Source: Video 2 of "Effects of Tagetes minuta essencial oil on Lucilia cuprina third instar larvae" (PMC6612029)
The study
The authors test essential oil from Tagetes minuta (marigold), dissolved in acetone, as a candidate biopesticide against the Australian blowfly Lucilia cuprina. Groups of 20 third-instar larvae (L3) are placed in glass vials on filter paper (12.56 cm²) impregnated with 0.2 mL of solution, at 27 ± 2 °C and 70% relative humidity, and examined at 6, 24 and 48 h.

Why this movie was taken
It is a solvent control (acetone only, no oil), filmed after 24 h of exposure, for comparison with other exposure times and with oil-treated larvae. Whole L3 larvae are seen under a stereomicroscope in one circular field surrounded by black. No fluorescent marker or stain is mentioned; colours are those of the larvae and background. No strain, frame interval, playback speed or scale is given, and no clock or scale bar is visible in the frames seen.

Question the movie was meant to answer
What do the body surface (cuticle), colour and movement of the larvae look like after 24 h with solvent alone?

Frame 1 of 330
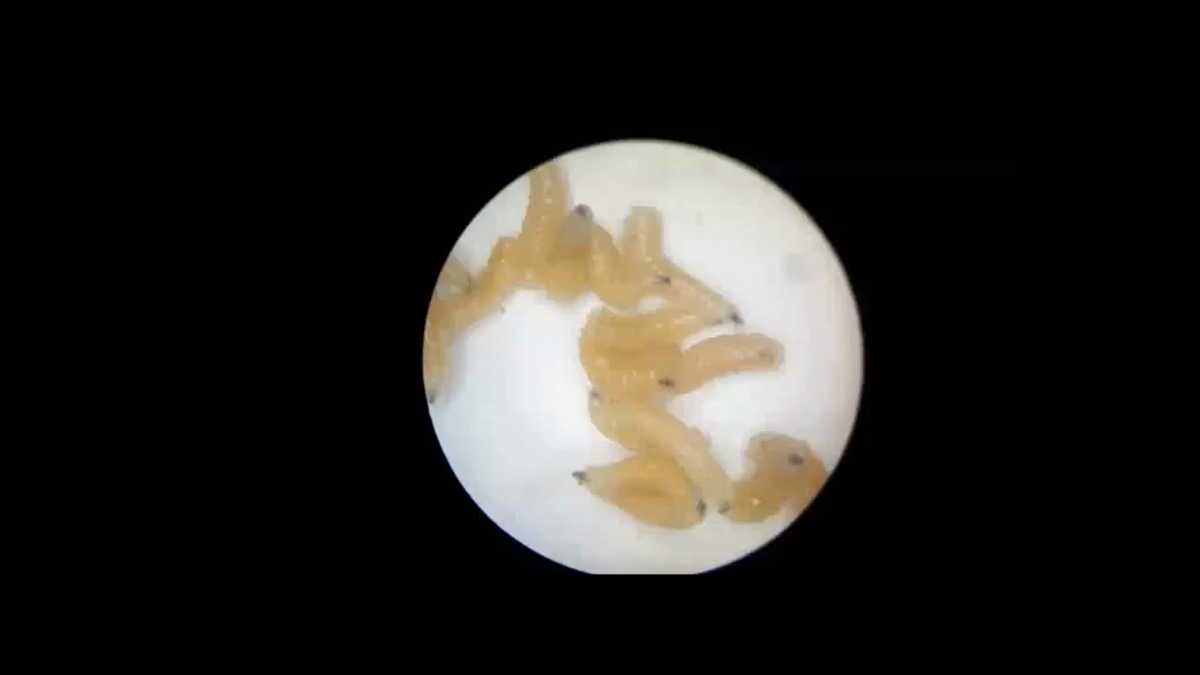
These are third-instar blowfly larvae, legless maggots that move on a hydrostatic skeleton: segmental body-wall muscles squeeze pressurised haemolymph inside a flexible chitin-protein cuticle, and waves of contraction carry the body along while the mouth hooks grip. Air enters mainly through paired spiracles at the blunt rear and reaches the tissues through tracheae. The maggot projecting from the central group shows this plan best: a small brown mark at its blunt free end, probably the spiracles, and a larger dark spot at its inner end, probably the sclerotised mouthparts. The lowest maggots look like two animals side by side, each with a dark spot of this larger kind, so their mouthparts probably point opposite ways. Elsewhere, single dark spots are harder to assign.

The cuticle and spiracles are also likely entry routes for the oil's volatile terpenes, which could disturb nerve, muscle or cuticle. This control asks what acetone alone leaves behind after 24 h.

Here the larvae look plump and turgid, with pale, translucent body walls and no widespread darkening, so neither melanisation from injury nor the tanning of pupariation is evident. They lie clumped, some extended and others strongly curved or shortened, as expected if their muscles are contracting independently. Contact between maggots is common, so clumping alone does not signal stress. One frame cannot show that they are alive and crawling; the following frames must test that.

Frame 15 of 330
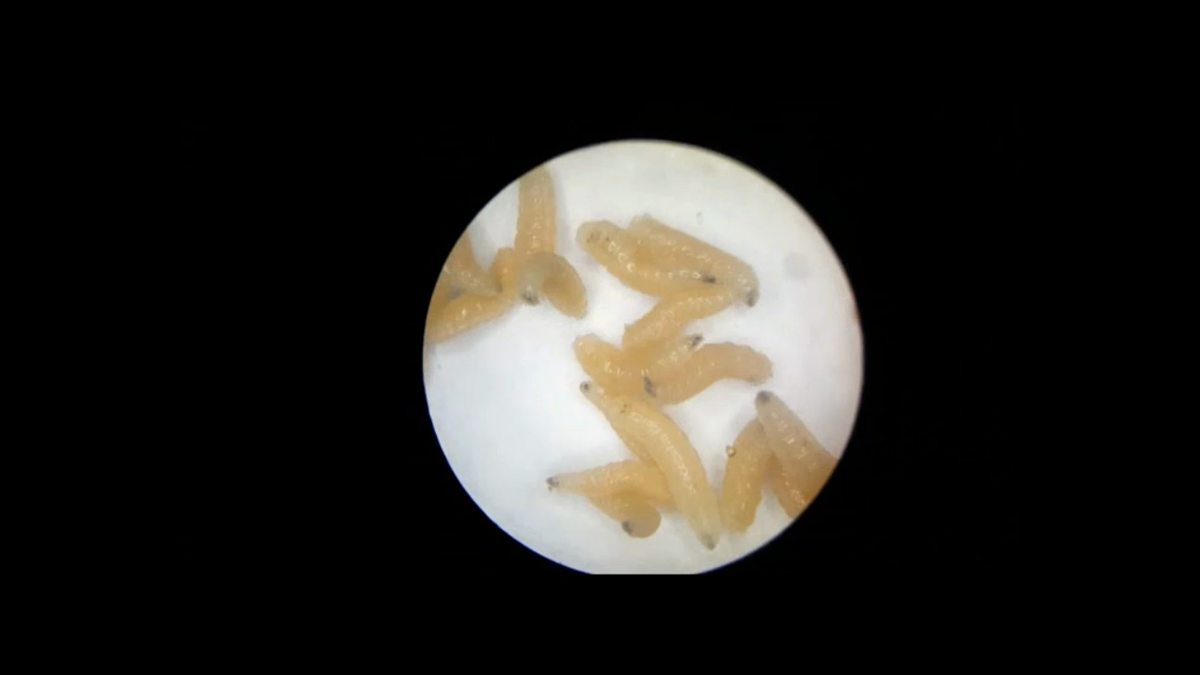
The larvae are alive and moving independently, so 24 h with acetone has not paralysed them. In the upper group, one larva swings its narrow, dark-tipped front from pointing away from the central cluster to pointing down beside it, then curls it under. Shortening the longitudinal muscles on one side probably bends the front this way, while pressurised haemolymph keeps it firm. Near the bottom, another narrow front first sweeps up against its neighbour, then swings back and reaches outward, as the clump loosens. Such reversals look more like searching than passive sliding, and imply working motor circuits in the ventral nerve cord. Without a time scale, crawling speed cannot be judged.

The cuticle stays pale and flexible, with no spreading darkening; its segment rings look clearer mainly because the image is sharper.

The other lowest maggot also moves its mouthparts, sliding them along its folded body and then curling them downward at the free end of the fold. Both dark ends of this pair therefore belong to heads, each under its own control.

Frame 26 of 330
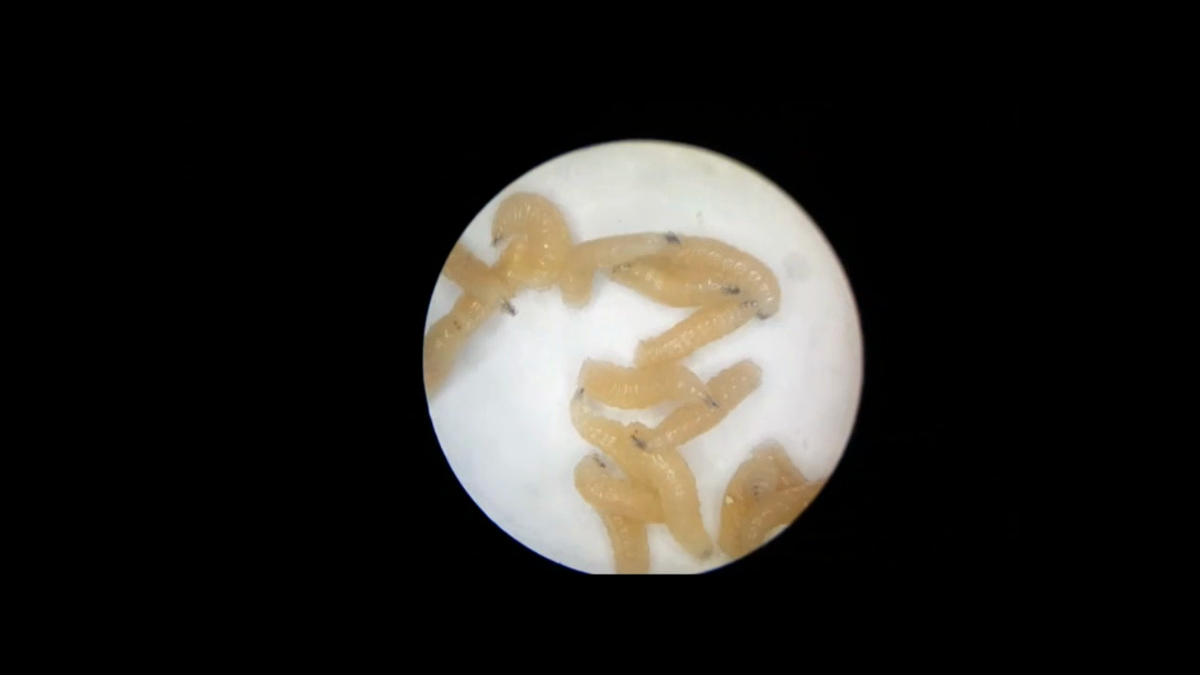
The larvae are probing with their front ends while most blunt rears barely shift, so this is mainly search rather than crawling. A larva in the upper group lifts its curled head, swings it outward, then stretches thin and pale until it lies along a neighbour's back. In the central group, another first pulls its front in, becoming short and broad, then pushes it out as a slender tip over an adjacent body. Longitudinal muscles probably shorten and bend the front; transverse muscles narrow it, and displaced haemolymph extends it. At the lower edge, a front sweeps through a wide arc.

The thin, still-transparent cuticle shows the forked dark marks at tapered ends to be the cephalopharyngeal skeleton, which carries the mouth hooks. Smaller paired brown dots at blunt ends are probably the posterior spiracles, which matches the anatomy of third-instar blowflies (PMC6197134).

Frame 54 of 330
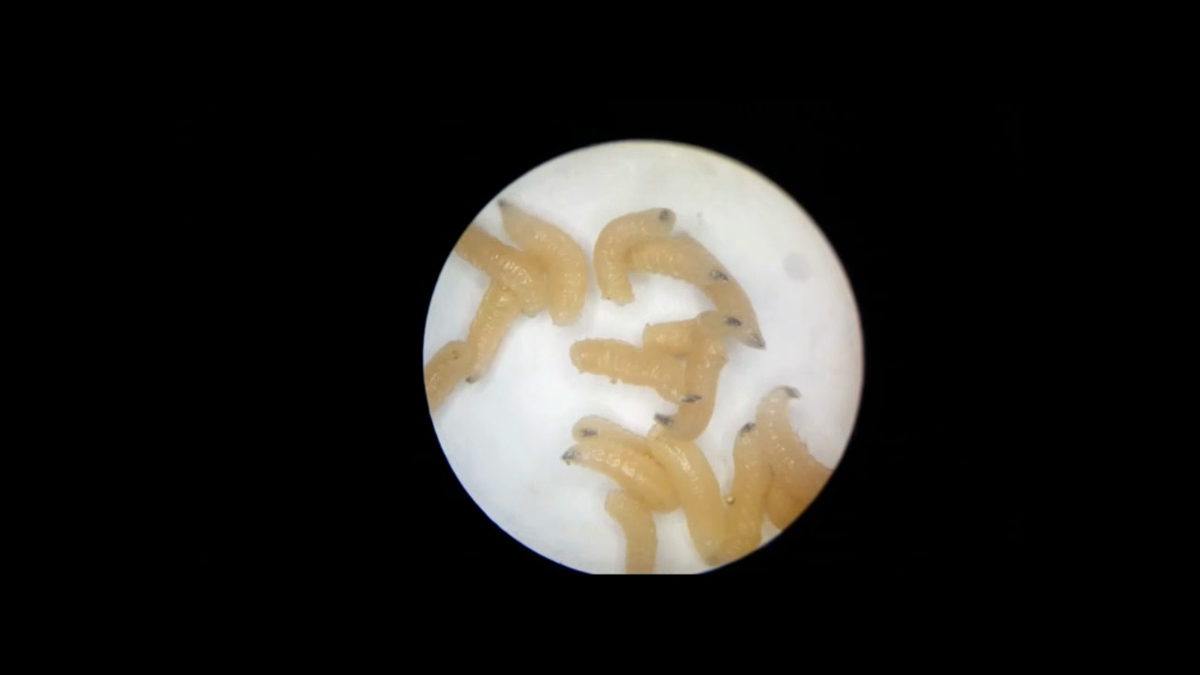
The larvae still bend strongly, and some now shift their rears too, so the activity goes beyond head search. At the upper left, one maggot tightens into a nearly closed ring, then opens and points its front outward. Longitudinal muscles on its inner side probably shorten, then relax as the opposite side contracts, so 24 h of acetone has not locked the body in contraction.

Its stretched neighbour shortens as its rear edges forward and its front draws back, then it lengthens again in an arch. This resembles part of a crawling stroke, though little ground is gained. In the centre, another larva's rear swings inward after a neighbour's front reaches it, while its own front bends into a hook. That could be a touch response or simple pushing.

Two fronts emerge from the lower-right clump, each carrying its own mouthpart skeleton, so this clump holds at least two active animals. Their cuticles fold and recover without spreading darkening.

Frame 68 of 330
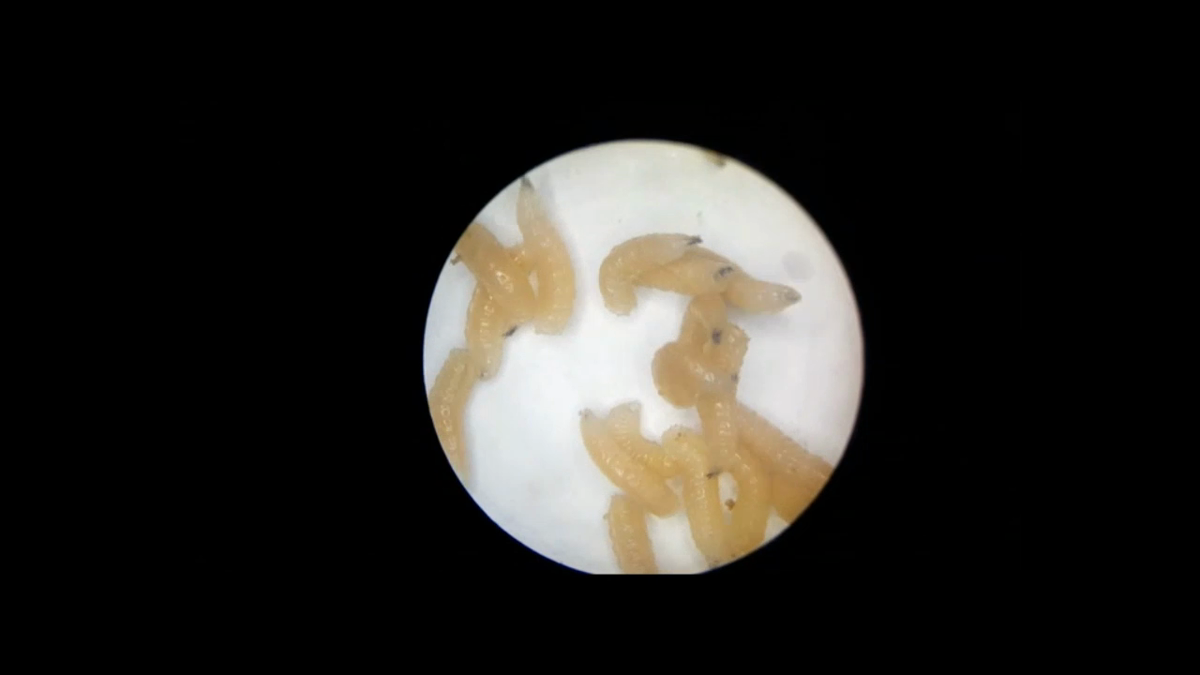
The larvae now combine head search with clear relocation of whole body segments, so the body wall can still relay contraction along its length after 24 h with acetone. In the central group, one maggot advances its front slightly, then draws its blunt rear far in toward its head, ending short and swollen. Longitudinal muscles probably shorten the rear segments and drive haemolymph forward, the gathering half of a crawling stroke. Two neighbours' fronts reach that rear just before it is pulled in. In fly larvae, touch at the rear often triggers forward movement, but a stroke already under way would look the same.

The hooked central larva unbends and pushes its slender front into the lower-right clump. The stretched upper larva meets a front from that clump nearly tip to tip; the upper front curls under, then swings outward, while the other draws back. That fits mutual contact avoidance, though one meeting cannot prove it.

The cuticles crease and stretch without lasting dents or spreading darkening.

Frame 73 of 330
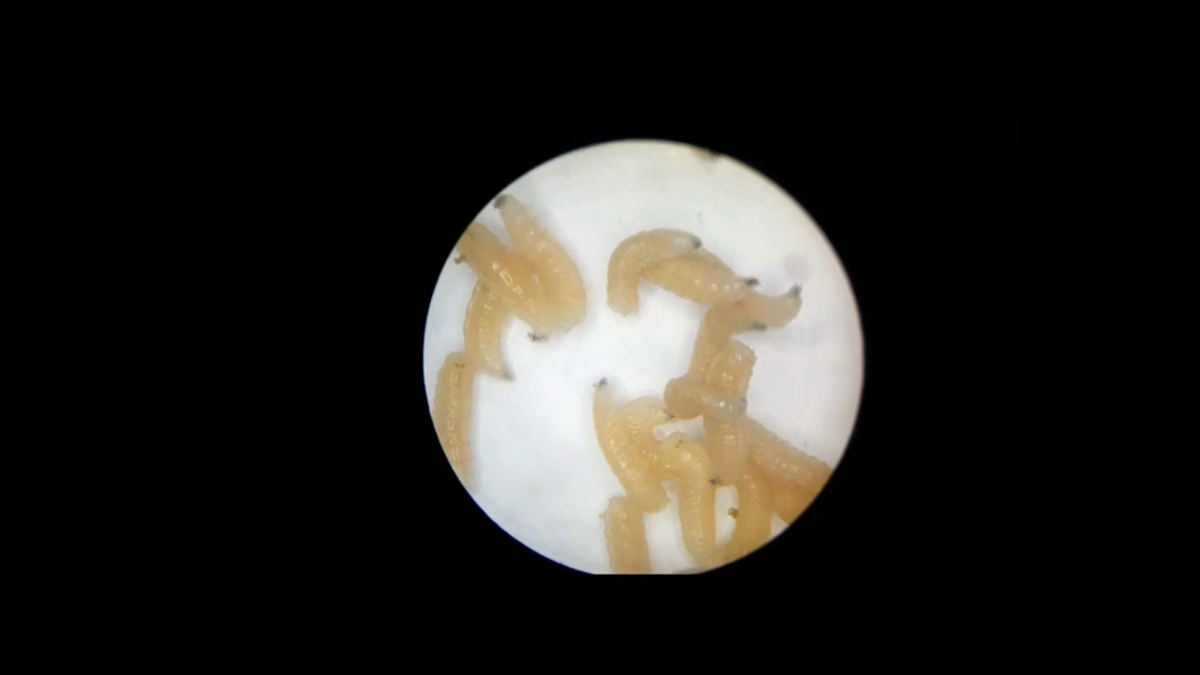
The larvae are extending and redirecting their fronts across all groups, each on its own schedule, so after 24 h of acetone the body-wall muscles still switch between shortening and lengthening. In the central group, a front folded back along its own body straightens and arches out to the opposite side, the mouthpart skeleton swinging with it. Muscles on the inner side of the bend probably relax while haemolymph refills the narrow front.

In the lower group, one larva curls its front over until the tip reaches the short, swollen maggot, whose bulging rear narrows as contact is made. The bulge may be relaxing from its earlier contraction, responding to touch or simply turning, so no reflex is proven. A neighbour lifts and stretches its pale front, exposing dark mouthparts.

Above, another front stretches and rolls, so its mouthparts pass from a pair of bars to a projecting tip; hook protraction may contribute. Most rears stay in place: this is again search more than travel, without spreading darkening.

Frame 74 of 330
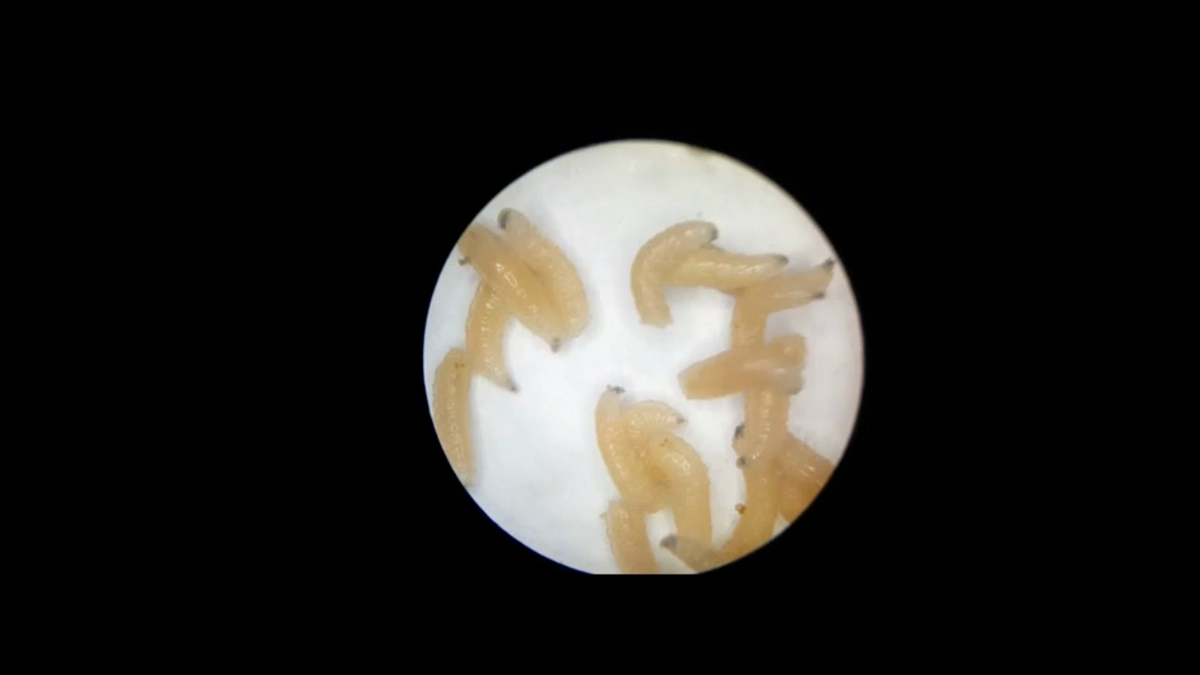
The short, swollen maggot in the centre has relengthened, apparently the extension that follows the gathering stroke seen earlier. Its rounded rear is now a longer, blunt cylinder, and its translucent front, with a dark tip, has pushed well outward across a neighbour while the rear has moved much less. Circular and transverse muscles probably squeeze the haemolymph forward as the longitudinal muscles relax, so the swelling was reversible contraction, perhaps exaggerated by viewing the body end-on. The front that had reached this rear is now separated from it. That fits escape from touch, but a stroke already under way remains possible.

Above, several fronts stretch outward and one blunt rear follows. The larvae at the opposite edge barely shift, so the field did not simply move; these larvae may be crawling or pulling one another. At the lower edge, another front emerges. Such large changes between adjacent frames suggest missing time, so speed is unreadable. Acetone-exposed cuticles still stretch without spreading darkening.

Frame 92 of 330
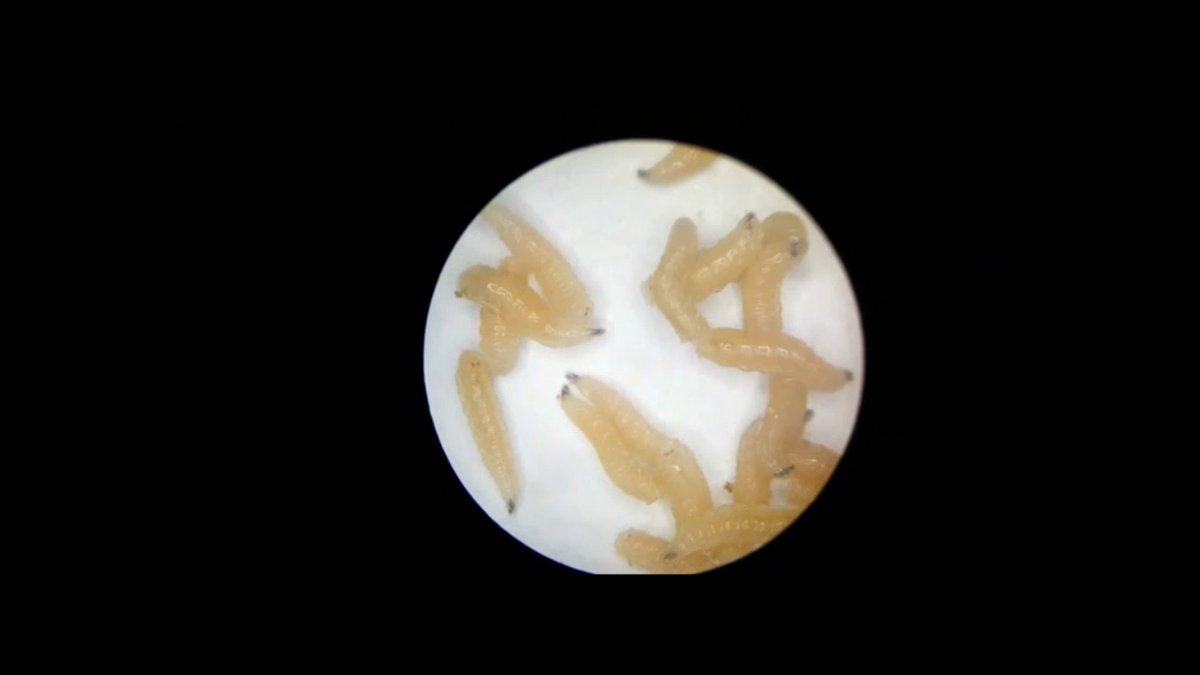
The larvae keep extending, withdrawing and redirecting their fronts, each out of step with its neighbours, so after 24 h of acetone their motor circuits still coordinate opposing movements. In the right-hand group, the maggot lying across another uncurls its front and points it outward while its rear stays nearly fixed. This is the animal that had been short and swollen; its long outline is now plain, so that contraction fully reversed. Its arched neighbour lifts and stretches to a slender point, then shortens until the tip is blunt and no mouthparts show. Muscles probably pull the head segments inward, pushing haemolymph back; turning away could also hide the mouthparts. In the lower central pair, one front sweeps over until it lies beside the other.

The isolated larva toward the left displays forked mouthparts at its tapered end and paired brown dots at its blunt end, both ends of the body plan on one animal. Another front enters from above, by crawling or stretching. The cuticles remain pale and flexible.

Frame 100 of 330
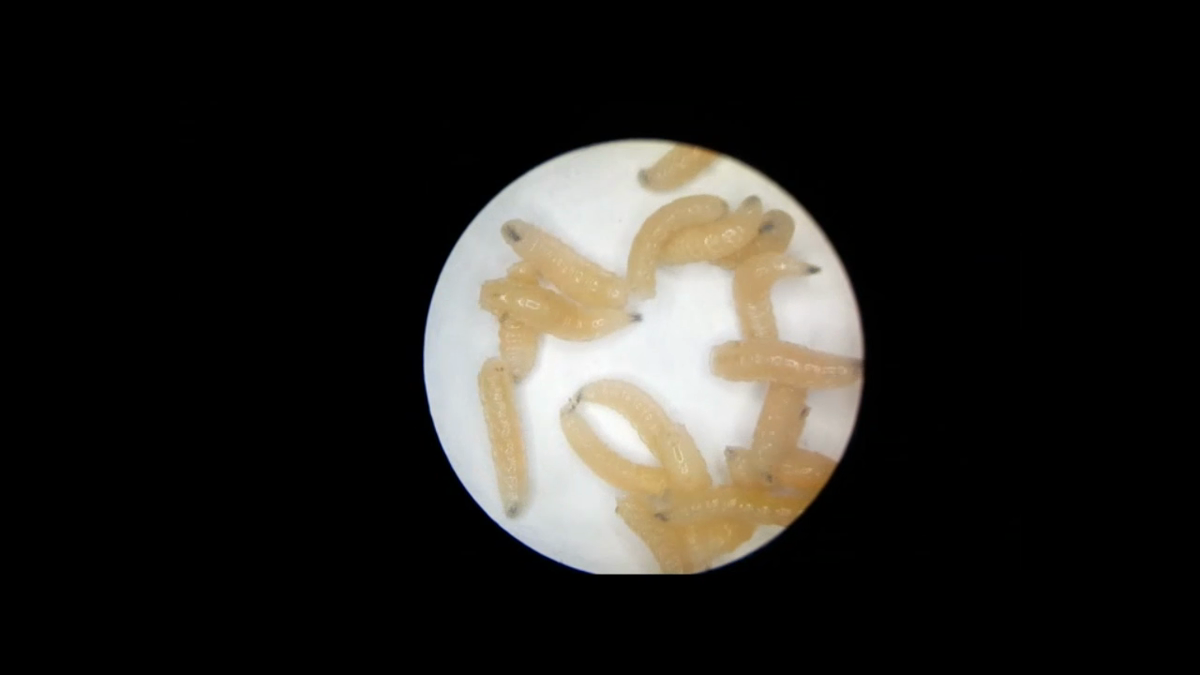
The larvae repeatedly draw in and push out their head segments, showing that the body-wall and head-retractor muscles still reverse their action after 24 h with acetone. In the right-hand group, the upright maggot starts with a bent, blunt front, then extends it to a slender point with the dark mouthparts at the tip. Circular and transverse muscles probably squeeze haemolymph forward as the retractors relax. The larva lying across it also lengthens outward from a blunt posture, reversing a withdrawal.

At the upper left, another larva's front shortens and the mouthparts blur into a dark patch under translucent cuticle, while its rear slides back to a neighbour's rear. Its clump drifts the same way, including the once-isolated larva, while the central pair stays put; active backing and passive dragging may both contribute.

That pair bows apart into a loop yet stays mouth to mouth, perhaps mutual probing. The cuticles remain pale and flexible. The abrupt change at the start suggests a gap in recording.

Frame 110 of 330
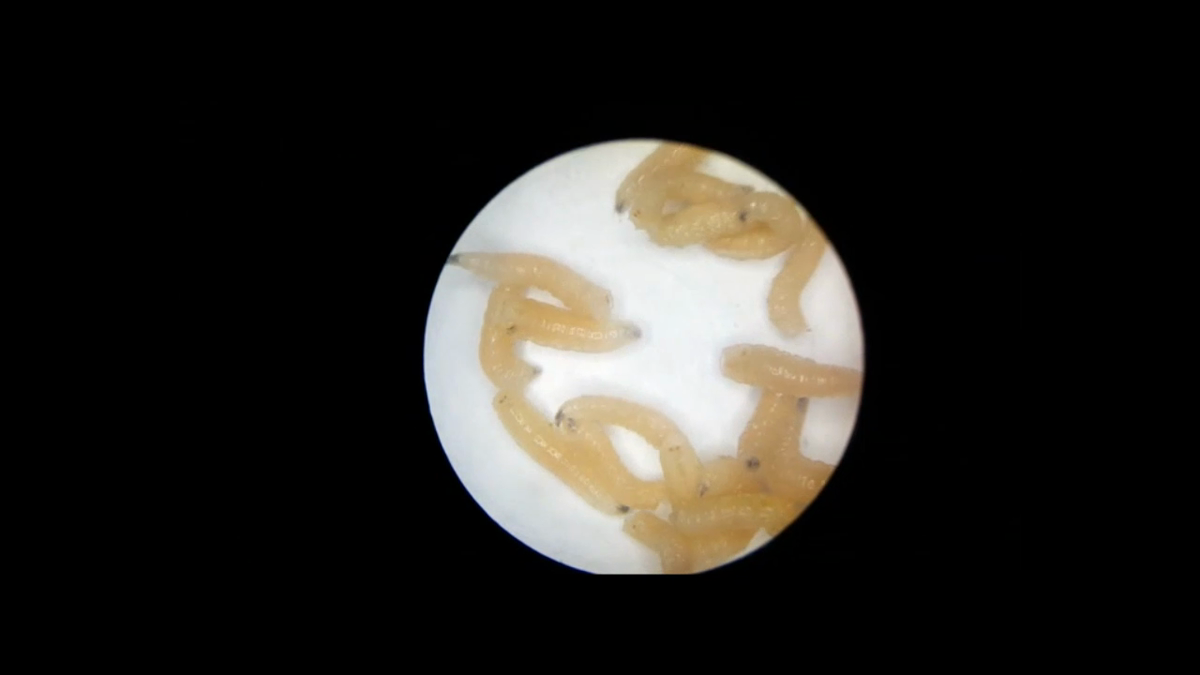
The larvae are now crawling as well as searching: one completes a forward stroke, the clearest evidence yet that contraction travels the length of the body after 24 h with acetone. In the right-hand group, the upright maggot first reaches outward with its slender front, then stretches, and finally pulls its rear clear of the larva lying crosswise. Its longitudinal muscles probably shorten the rear segments while the mouth hooks, out of sight by then, hold the front.

The isolated larva swings its front toward the central pair and stretches alongside them, its rear following a little. The pair part as it arrives, then bring their mouthparts together again, so they were not locked together; touch or jostling could explain the break.

At the upper left, the withdrawn head re-extends to a fine point. The arched upper larva draws in its rear, showing spiracles rimmed by small points, probably normal papillae rather than damage. The cuticles remain pale and flexible.

